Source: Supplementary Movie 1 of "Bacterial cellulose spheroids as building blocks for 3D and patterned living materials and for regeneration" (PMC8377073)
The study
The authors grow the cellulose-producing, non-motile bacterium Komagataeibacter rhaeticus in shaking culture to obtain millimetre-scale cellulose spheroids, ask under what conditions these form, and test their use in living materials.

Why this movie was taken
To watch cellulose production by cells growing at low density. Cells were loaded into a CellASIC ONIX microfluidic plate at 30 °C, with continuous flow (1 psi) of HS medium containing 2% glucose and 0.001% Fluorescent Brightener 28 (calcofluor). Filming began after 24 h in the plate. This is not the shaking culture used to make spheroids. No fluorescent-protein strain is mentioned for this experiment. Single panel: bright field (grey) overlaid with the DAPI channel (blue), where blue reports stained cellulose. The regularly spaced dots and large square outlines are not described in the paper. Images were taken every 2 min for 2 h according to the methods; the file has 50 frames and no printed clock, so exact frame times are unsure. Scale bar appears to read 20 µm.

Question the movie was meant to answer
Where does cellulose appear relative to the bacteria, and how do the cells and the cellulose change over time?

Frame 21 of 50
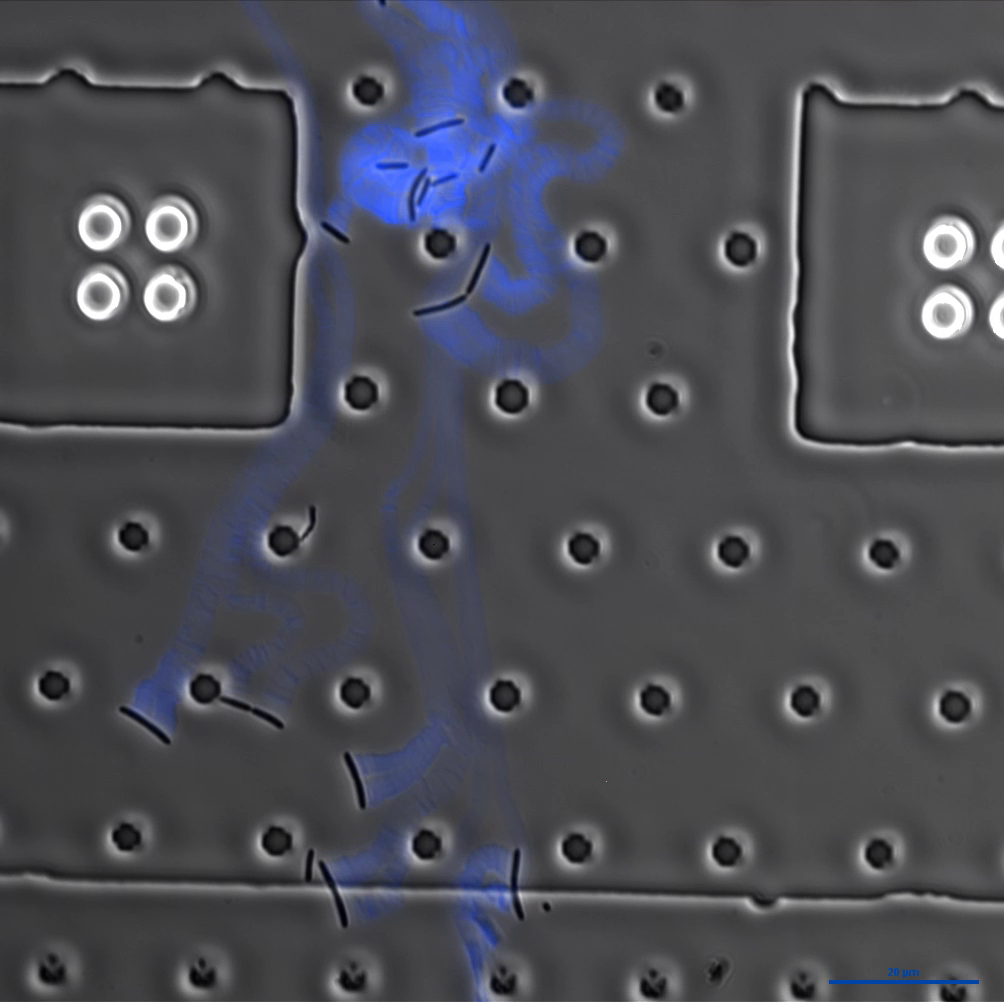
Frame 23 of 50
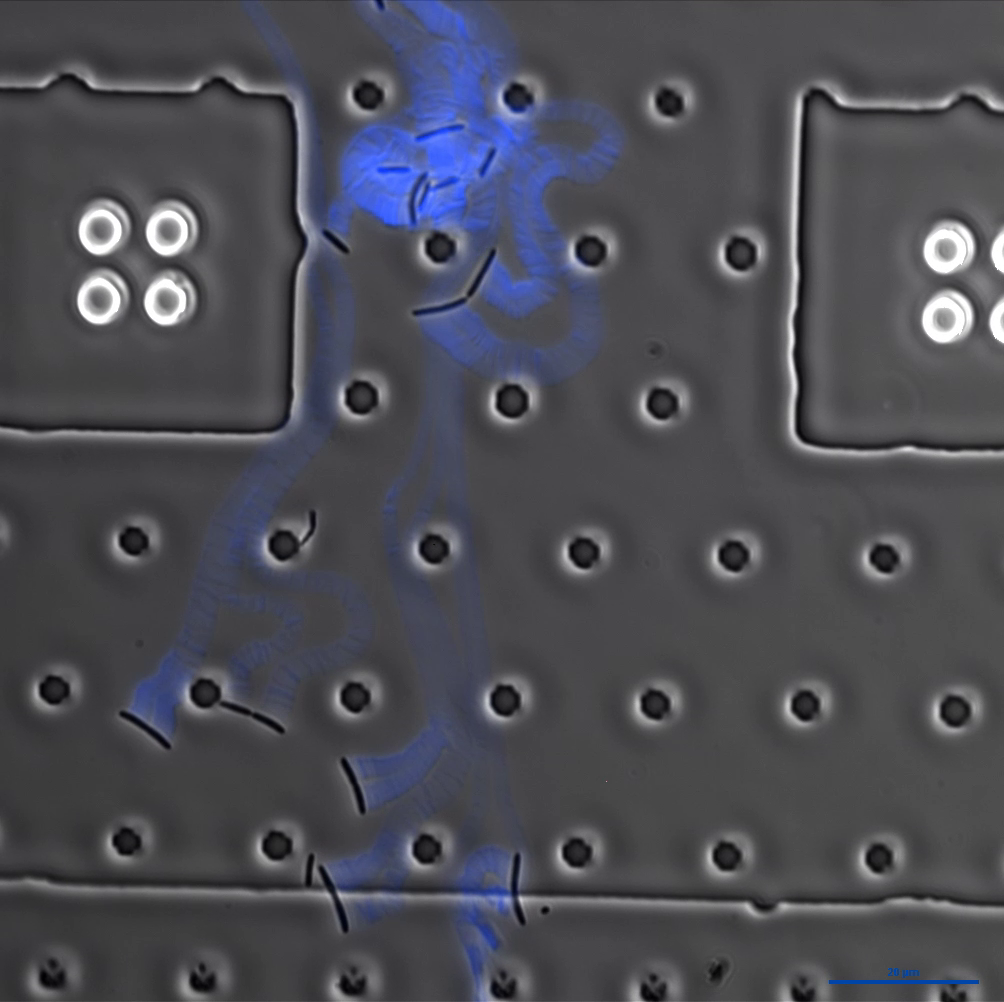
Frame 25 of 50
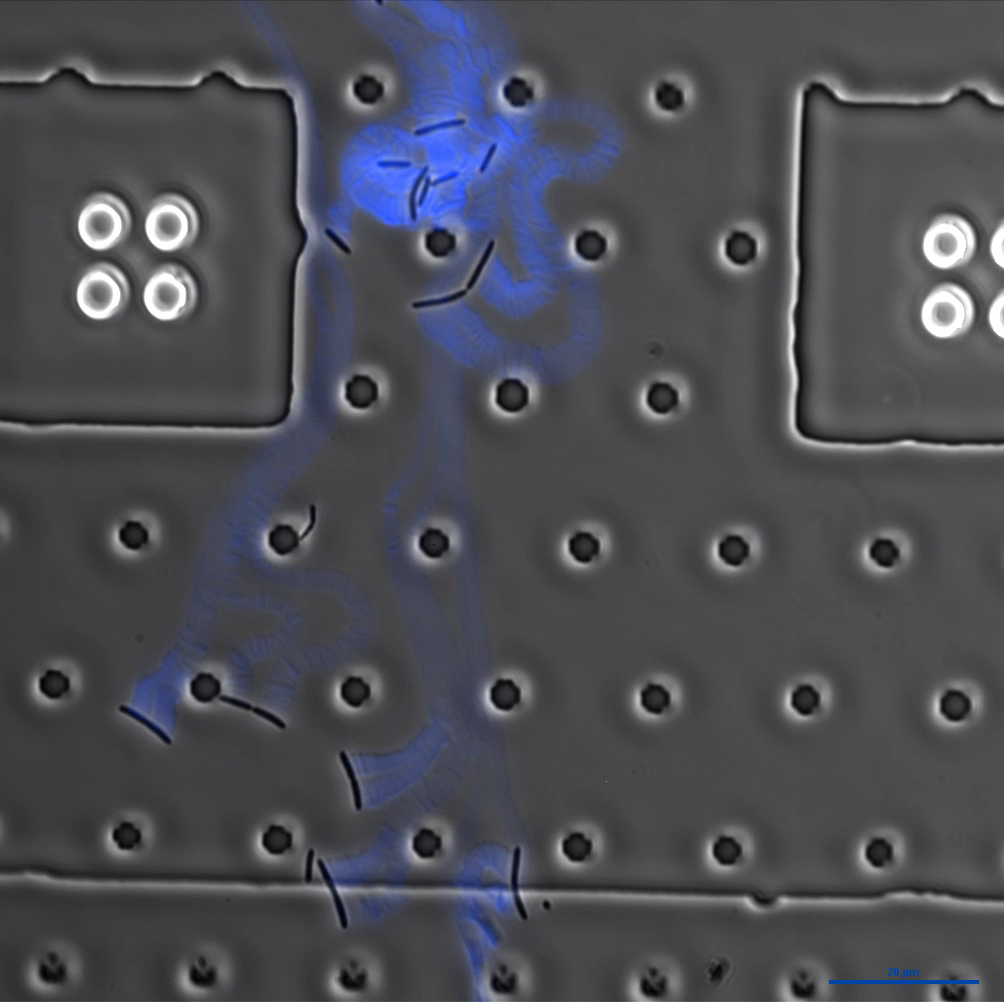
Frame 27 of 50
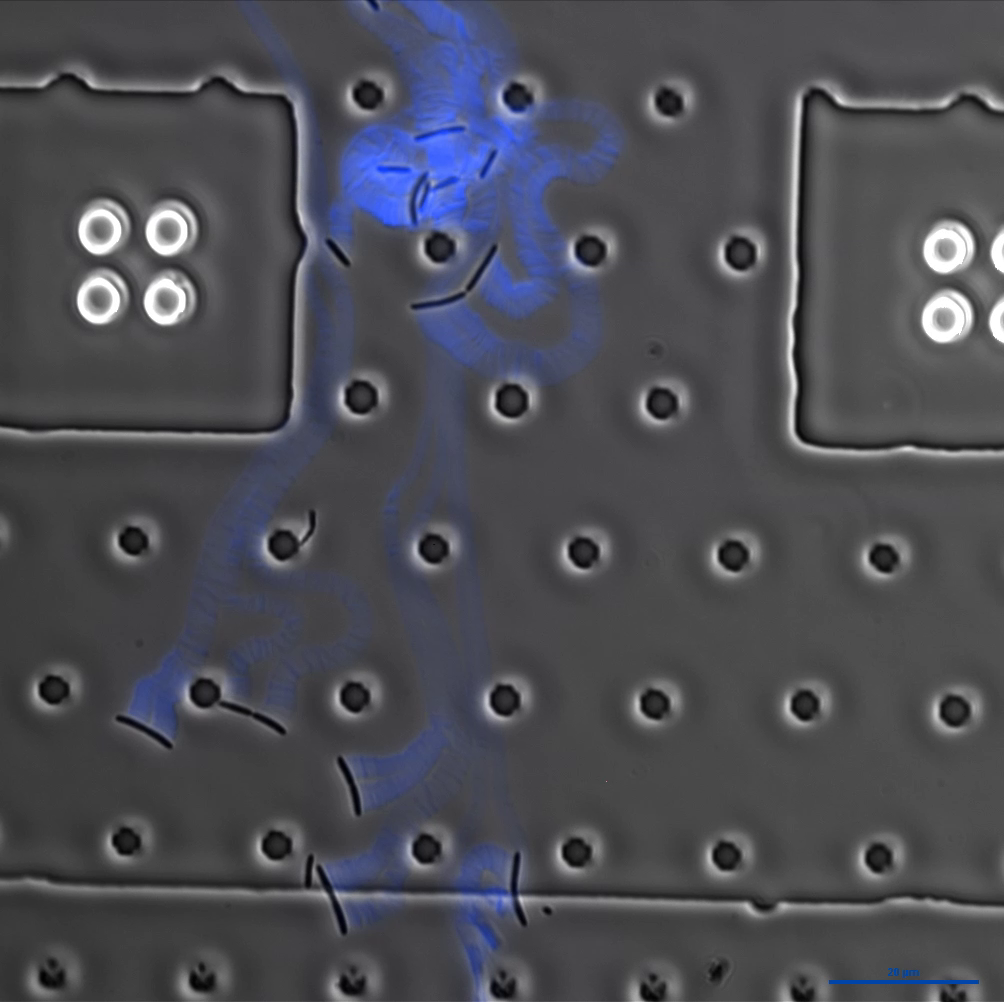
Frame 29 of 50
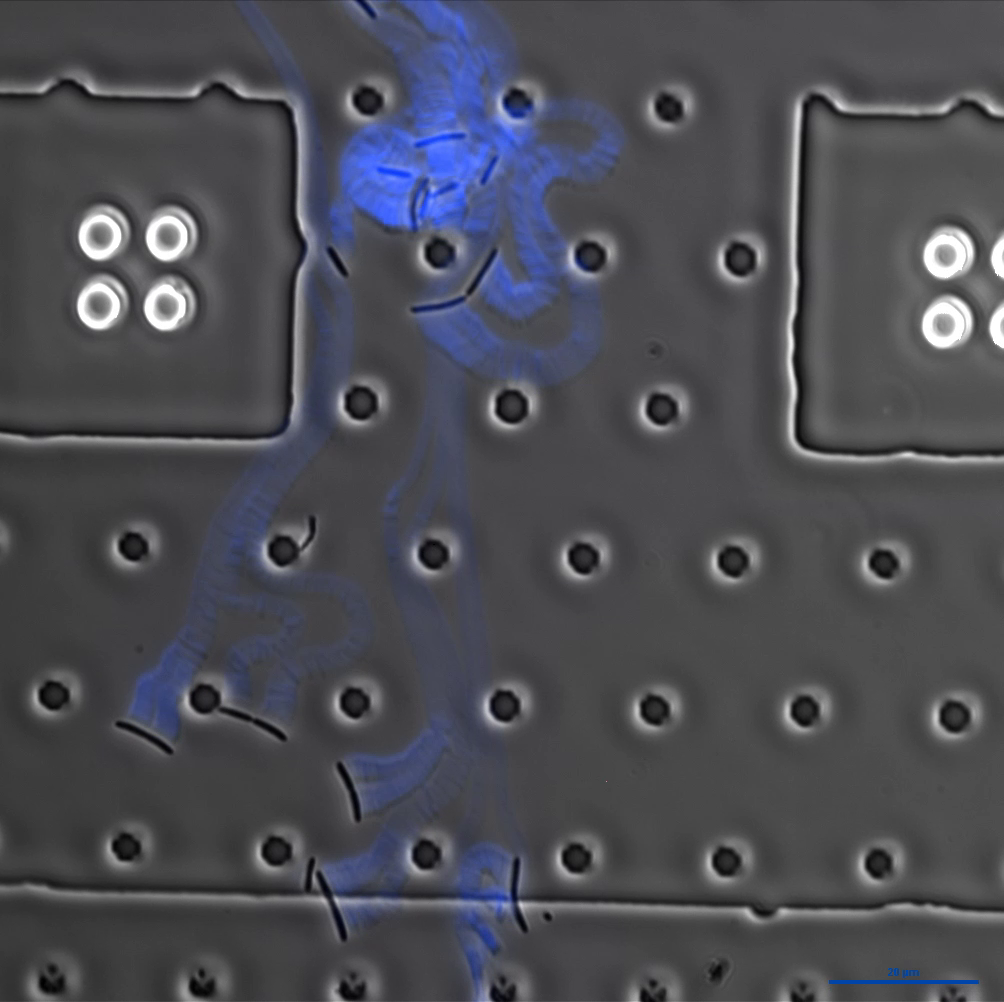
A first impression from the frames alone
Ribbon splits at midcell before the cell is clearly notched. Seen: a central gap opens in the curved band at about frames 21-34, before the rod at its end is clearly notched. The leftmost band gains a similar gap, although its cell has no clear notch even at frame 50. Later each half has its own strand. Inference: export stops or thins at the future division site before constriction is visible, so the ribbon reports division early. Alternatives are a filamentary band splitting mechanically as the cell bends, or a shallow notch hidden by bright-field resolution.

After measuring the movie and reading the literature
Cellulose ribbons split at mid-cell around division
Cellulose bands made by dividing bacteria split lengthwise at mid-cell, but the split clearly came before visible pinching in only one of four cells measured, and even there the order depends on how pinching is measured.

The decisive tests cannot be run on this movie: there is no membrane, FtsZ or synthase marker and no block of septation. The test that could be run, gap onset against notch onset, favoured 'gap first' in 1 of 4 cells.

Komagataeibacter spins cellulose from one flank, so the ribbon records which stretch of cell has been exporting. I registered the movie, corrected a separate blue-channel shift, straightened each cell, and compared stain beside the cell with darkness of the half facing away from the ribbon.

Mid-cell ribbon gaps are real in three of four cells. In the curved-band cell the gap is above background from the first frames (0.12 vs 0.01 at frame 2, 0.23 at frame 8), while the far side shows no notch above noise until frames 20-23: a lead of 12-15 frames, perhaps 25-35 min. But a two-sided measure, which may include crease, finds a weak notch from frame 9 (0.067 vs 0.005). A simulated 10% narrowing gives about 0.05-0.08, which is the noise level.

The other three cells do not support the order. The leftmost rod looks smooth when its band splits at frames 12-14, but a mid-cell dip is measurable from frame 2 and reaches 0.10 at frame 14, together with the split. The lower cell of the top pair already has a dip of 0.126 at frame 8 with its gap; the gap peaks at 0.28 at frame 11 and falls to 0.05 at 20 while the dip stays, and the cell does not divide. The upper cell of that pair gains a slightly off-centre dip (0.198 at frame 50) with no gap. So a gap is neither always first nor committed to division.

Bending explains the wide late hole in the curved band, where bow rises from 5 to 16 px. It explains onset less well, since bow is nearly flat in the leftmost cell as its split appears. A synthesis-made slit could not be separated from a tear.

The source paper reports branching 'as the cells divide' and prints the leftmost cell with a split band in Fig. 1d; Fig. 1e draws forks on divided pairs. It gives no timing. Passages read in other papers do not either. Both other movies opened are macroscopic.

Conclusion: ribbon splitting around division is already in the paper. That it runs ahead of constriction is seen in one cell, with a measure-dependent lead. That export stops at the division site is untested.

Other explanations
1. Shallow constriction already present, hidden by optics (about 0.6; this is the favoured reading). For: dips in L from frame 2 and D1 from frame 8, C's two-sided notch from frame 9; 10% narrowing sits at the noise level. Against: C's far-side notch stays at null until frame 20.

2. Mechanical fanning or tearing as the cell bows toward its ribbon (about 0.25 as sole cause). For: C, L and D1 all bow toward their ribbon; C's bow rises from frame 1 and its late triangular hole (frames 37-50, sagitta 5 to 16 px) tracks the bend. Against: L's bow is flat as its split appears; D1 keeps a 2.2-2.8 px bow through frame 40 while its gap opens and closes.

3. Fold or overlap in a crumpled band (about 0.1; may fit D1's transient gap). For: L's fresh band is crumpled at frames 1-10. Against: C and L end as two strands.

4. Channel shift or compression artefact (<0.03 for the gap itself). Shift is real but corrected; the crease is also in bright field. Blue overlap on cells could still affect weak notch values.

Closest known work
Nearest: PMC8377073 (source, opened): same cells, branching as cells divide. Left as new: only the order of split and pinch, seen in 1 of 4 cells and not established.

PMC7811197 (opened at keyword passages): cryo-ET of ribbons and cortical belt in G. hansenii/xylinus; division only inferred from cell density; no mid-cell ribbon split in passages read.

PMC3235090 (opened at keyword passages): pellicin elongates G. xylinus; authors speculate on a division-cellulose link; no live ribbon imaging in passages read.

PMC12676291 (opened at keyword passages): microfluidic calcofluor time-lapse of K. xylinus; network measures, no splitting at division in passages read.

PMC6559022 (opened at keyword passages): review; division-gene mutants alter membranes.

PMC4877109 (abstract opening only): terminal complexes. 

Older non-PMC Acetobacter ribbon work is a lead from memory that I could not check.

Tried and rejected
Two-sided notch measure may include ribbon crease, so far-side was added; both are reported because they disagree in C. First tracing locked on pillars for D1/D2 and was redone. Patch flow tracking to separate synthesis-made slit from tear was too noisy. My first report called D2 uninformative; its late dip without a gap is a count against and is now included. Pair P was already deeply notched with two bands at frame 1. Wall-crossing cells were not measured. Output for S, P and T was partly cut off and is not used.

